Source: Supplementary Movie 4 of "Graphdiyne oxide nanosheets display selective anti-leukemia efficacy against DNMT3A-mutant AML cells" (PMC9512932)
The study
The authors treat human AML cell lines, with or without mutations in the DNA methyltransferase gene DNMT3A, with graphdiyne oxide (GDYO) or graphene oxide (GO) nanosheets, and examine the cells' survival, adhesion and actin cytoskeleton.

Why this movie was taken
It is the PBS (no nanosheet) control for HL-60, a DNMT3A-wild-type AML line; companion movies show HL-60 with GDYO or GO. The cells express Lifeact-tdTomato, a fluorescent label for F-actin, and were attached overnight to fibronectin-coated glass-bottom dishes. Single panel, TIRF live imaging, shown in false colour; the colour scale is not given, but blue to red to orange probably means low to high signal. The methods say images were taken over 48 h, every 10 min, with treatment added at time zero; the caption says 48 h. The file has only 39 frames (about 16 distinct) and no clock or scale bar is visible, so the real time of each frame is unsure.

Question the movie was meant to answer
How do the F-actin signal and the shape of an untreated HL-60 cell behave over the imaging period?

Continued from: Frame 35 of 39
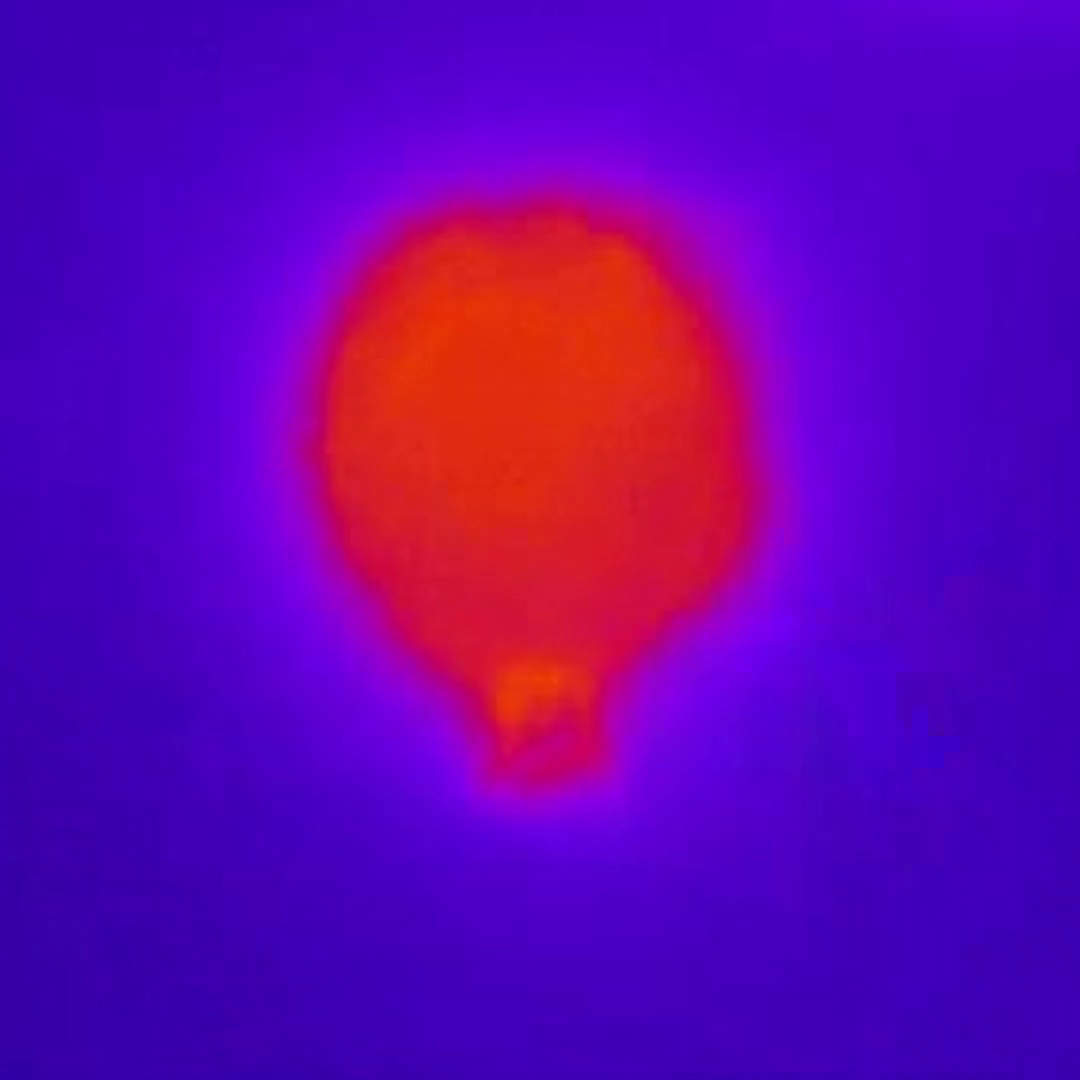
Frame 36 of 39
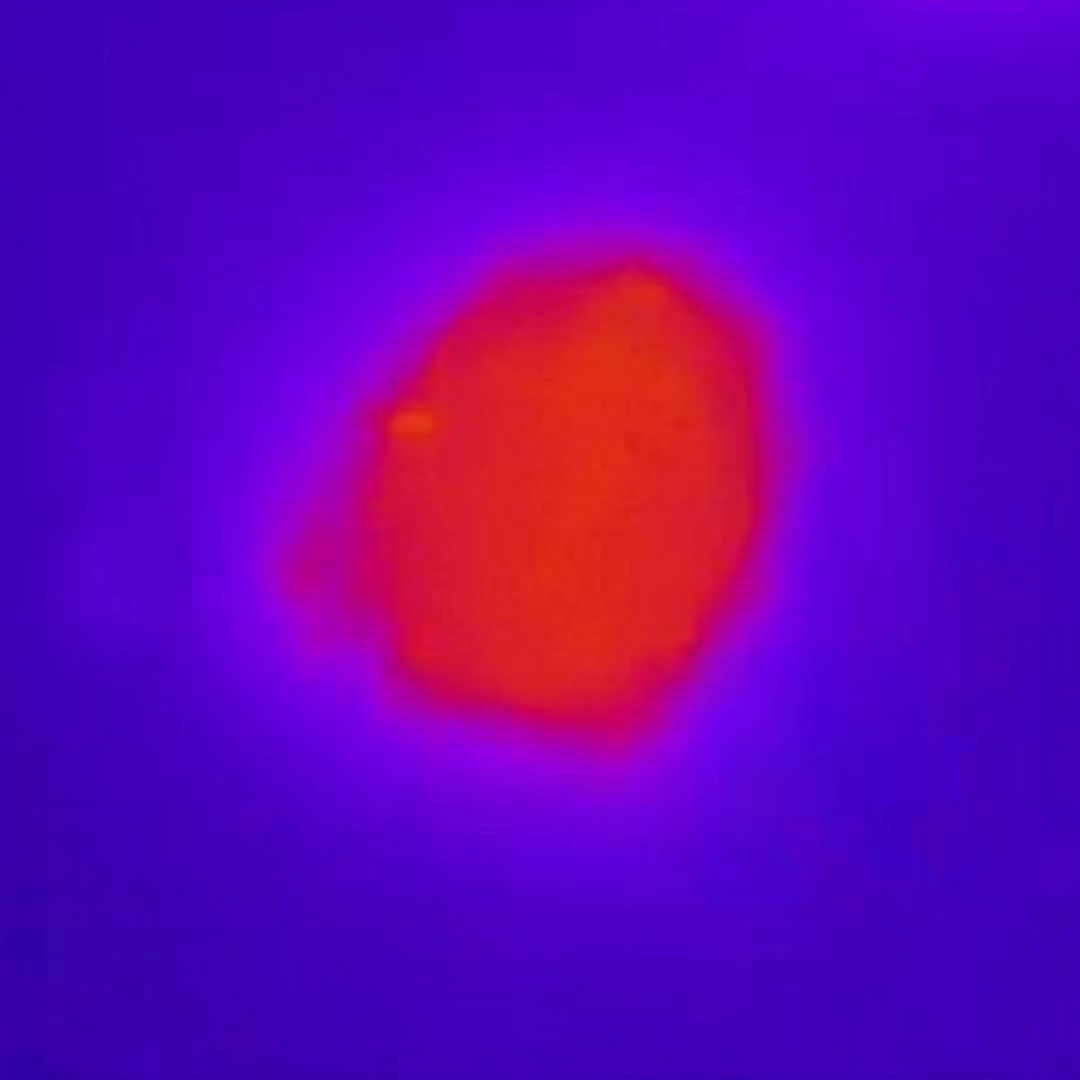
The HL-60 cell has resolved its necked protrusion within one interval and returned to a compact, angular shape. The tip has drawn back only partly, while the margins beside the neck have moved out and the former spike side has pulled in. The body has therefore filled in around the protrusion as much as the protrusion has retracted. Myosin II contraction probably squeezed cytoplasm that way, and the loss of the Lifeact-rich base fits a transient bleb neck or pseudopod; a stable uropod now looks less likely.

One flank has also withdrawn, leaving a small bright focus at its edge, probably collapsed cortical actin or a remaining integrin-linked site. Below it, a weak-signal fringe reaches slightly beyond the old margin, so it is probably a new thin ruffle or bleb rather than only a retraction remnant. The small net shift does not establish migration. The body is slightly dimmer, but strong Lifeact signal persists under PBS.

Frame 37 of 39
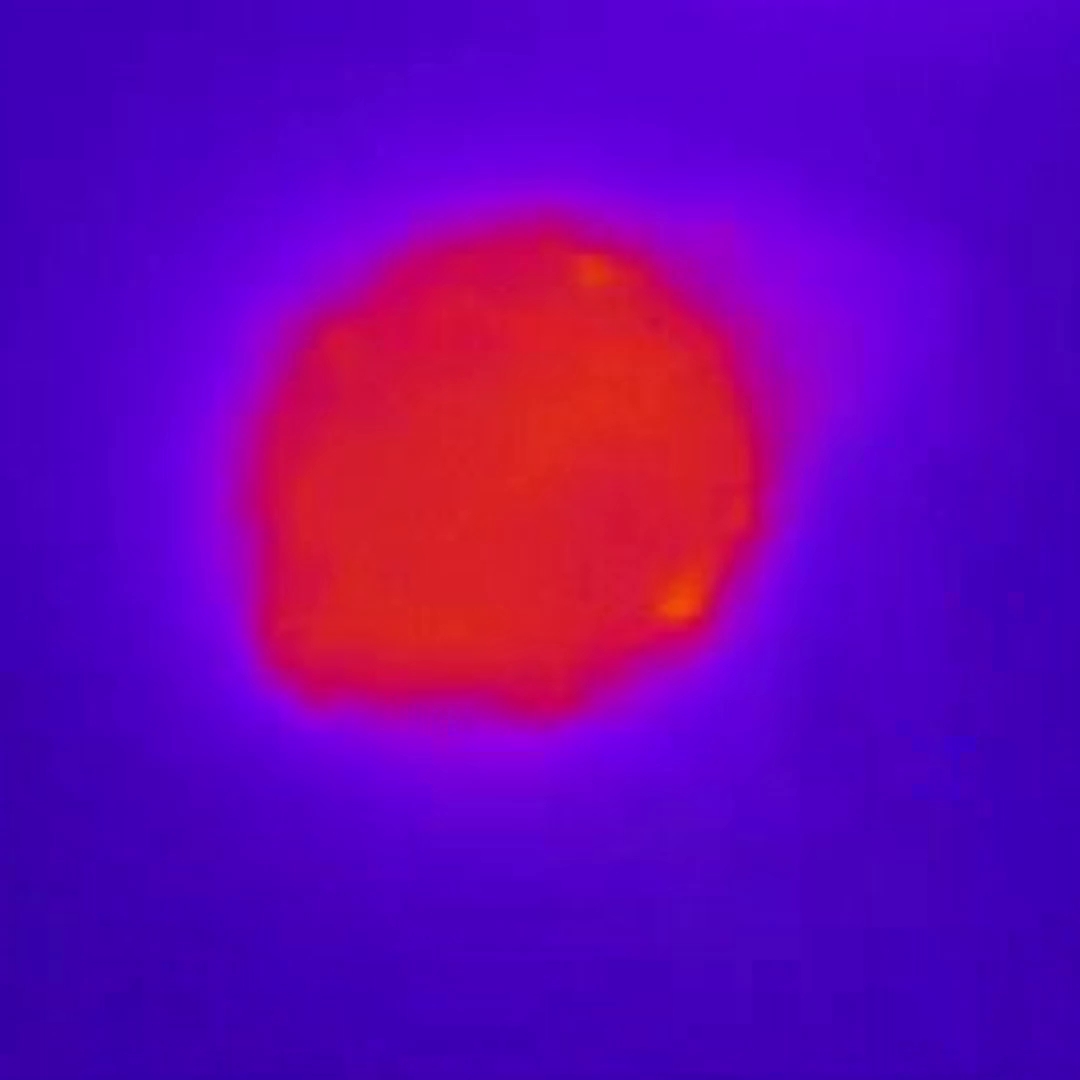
The HL-60 cell is spreading again, mainly by re-extending the flank it had just withdrawn, and its footprint grows by about a quarter. The body fills the weak-signal fringe and goes slightly past it, while the margin directly opposite stays nearly in place, so the footprint widens rather than the cell simply moving or the field drifting. This supports the fringe as a leading ruffle or bleb rather than a retraction remnant. Arp2/3-driven actin growth probably advanced it, with cytoplasm and perhaps new integrin contacts following, although pressure-driven bleb expansion could also fill it. The former spike side also edges out, while the margin that had carried the necked protrusion draws in, erasing the last of its tip.

The focus on the re-extended flank has dispersed as the edge advanced, arguing against a stable adhesion. Two others now sit on the far half of the cell. One lies at the corner where the former protrusion's side has withdrawn, and may be collapsed cortical actin. The other lies near the former spike side, where the margin has moved out a little, so retraction alone does not explain these foci; cortical actin patches or folded membrane are possible. A faint haze beyond the nearby shoulder may be thin or out-of-focus membrane. Clear Lifeact signal persists, so the latest contraction under PBS was again reversible.

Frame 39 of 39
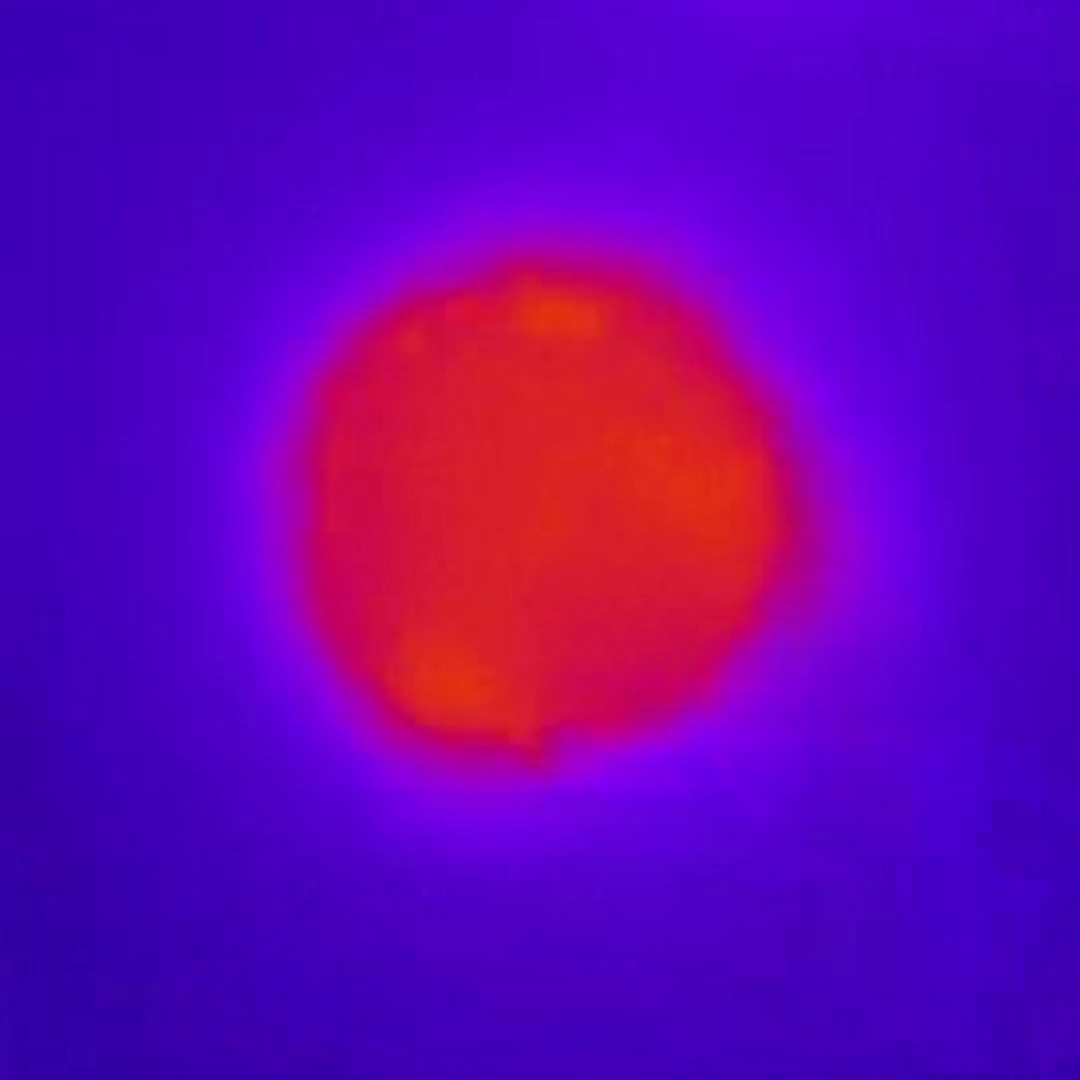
The HL-60 cell ends by evening out into a near-circle while staying spread. It first withdraws the flank it had just re-extended while the opposite margin advances slightly, so that spread was not a lasting front either. Its corners then soften, except for a small notched point at one margin, perhaps a ruffle or a remaining tether. The footprint falls by only about 4%, so this is mostly a smoothing of the edge, with cortical tension balanced by even spreading, rather than a strong myosin II contraction.

Of the two Lifeact-rich foci, the one at the withdrawn corner disappears. The other lengthens and brightens while a weaker patch appears beside the recently withdrawn flank, and both then fade. The longer focus moves inward with its margin in the last step, as expected of a cortical patch, but the whole outline shifts together then, so drift is possible and migration unproven. Broader Lifeact-rich zones now lie near the notched point and on the flank opposite the withdrawn one, through actin redistribution or altered thickness.

Across the movie, this PBS-treated cell repeatedly reshaped its edge without keeping a front. Its body dimmed by about a quarter above background, yet it kept clear Lifeact signal with no visible detachment or fragmentation.

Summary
An HL-60 cell's shape reflects a balance: Arp2/3- and formin-driven actin assembly pushes the edge out, myosin II tension and cofilin recycling draw it in, and integrins anchor it to fibronectin. That wiring is known from other work; this movie shows only Lifeact signal and outline. The cell began asymmetric, with a tapered bright pole and small projections (frame 1). It lost these and grew a lobe (frame 17), then a spike (frame 26). It rounded (frame 28), spread (frame 30), pulled back one flank (frames 31–32), spread to its largest footprint (frame 34), pushed out a necked protrusion (frame 35), largely filled in around it (frame 36), spread again (frame 37) and ended nearly circular but still spread (frame 39). No protrusion became a lasting front. The final footprint is about 18% larger than at the start, and body signal about a quarter lower. Only 16 images are distinct: the first fills frames 1–16 and the second frames 17–25, and the two HL-60 nanosheet movies are held in the same way, so the early stillness is playback, not a quiet cell. Sixteen images span 2.5 h if taken every 10 min, or lie about 3 h apart if spread evenly over 48 h; no pace can be assigned.

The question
Partly answered. The untreated cell keeps clear Lifeact signal and an intact, changeable outline throughout, without visible fragmentation or detachment. Its signal is not constant: it is highest in frames 1 and 17, already lower in frame 26, and then falls almost steadily to frame 39. Bleaching, a slow focus change or some F-actin loss could each explain this. The single HL-60 cells in the GDYO and GO movies dim by about a fifth, similar to this one, so the fall by itself is not evidence of a nanosheet effect. One cell per condition, an uncalibrated colour scale (assumed linear here), out-of-focus glow and uncertain timing limit the answer.

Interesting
First, the dimming follows image order, not footprint. Frames 1 and 36 have nearly equal footprints, yet the body is about 22% dimmer in the later one, and spreading from frame 28 to frame 30 barely changed mean brightness. Thinning by flattening is therefore unlikely to be the main cause. The GDYO and GO cells dim while ending smaller, which favours bleaching or another imaging-linked loss. I am fairly sure of the pattern, less of the cause; image matched cells at different exposure counts, with a volume dye and fixed-cell phalloidin. Lifeact itself can also alter actin and weaken cofilin's action in other cells (PMC6397297), so unlabelled controls would help.

Second, the cell's centre shifts by roughly a third of its diameter away from the former spike side (frames 1 to 39), without a stable front. This could be slow, unpolarised crawling. My confidence is low: in several steps (26–27, 31–32, 38–39) the whole outline shifts together, and the neighbour's glow moves by different amounts, so there is no fixed reference. Track cells against fixed beads, with and without β1-integrin blocking.

Third, Lifeact-rich foci and bands come and go at margins that withdraw, round or, at times, advance (frames 28, 33, 34 and 36–39). They may be collapsed protrusions, cortical patches or podosome-like contacts. Their transience is fairly clear, their identity is not; image faster with a membrane marker plus vinculin or cortactin, and inhibit Arp2/3 or myosin II.

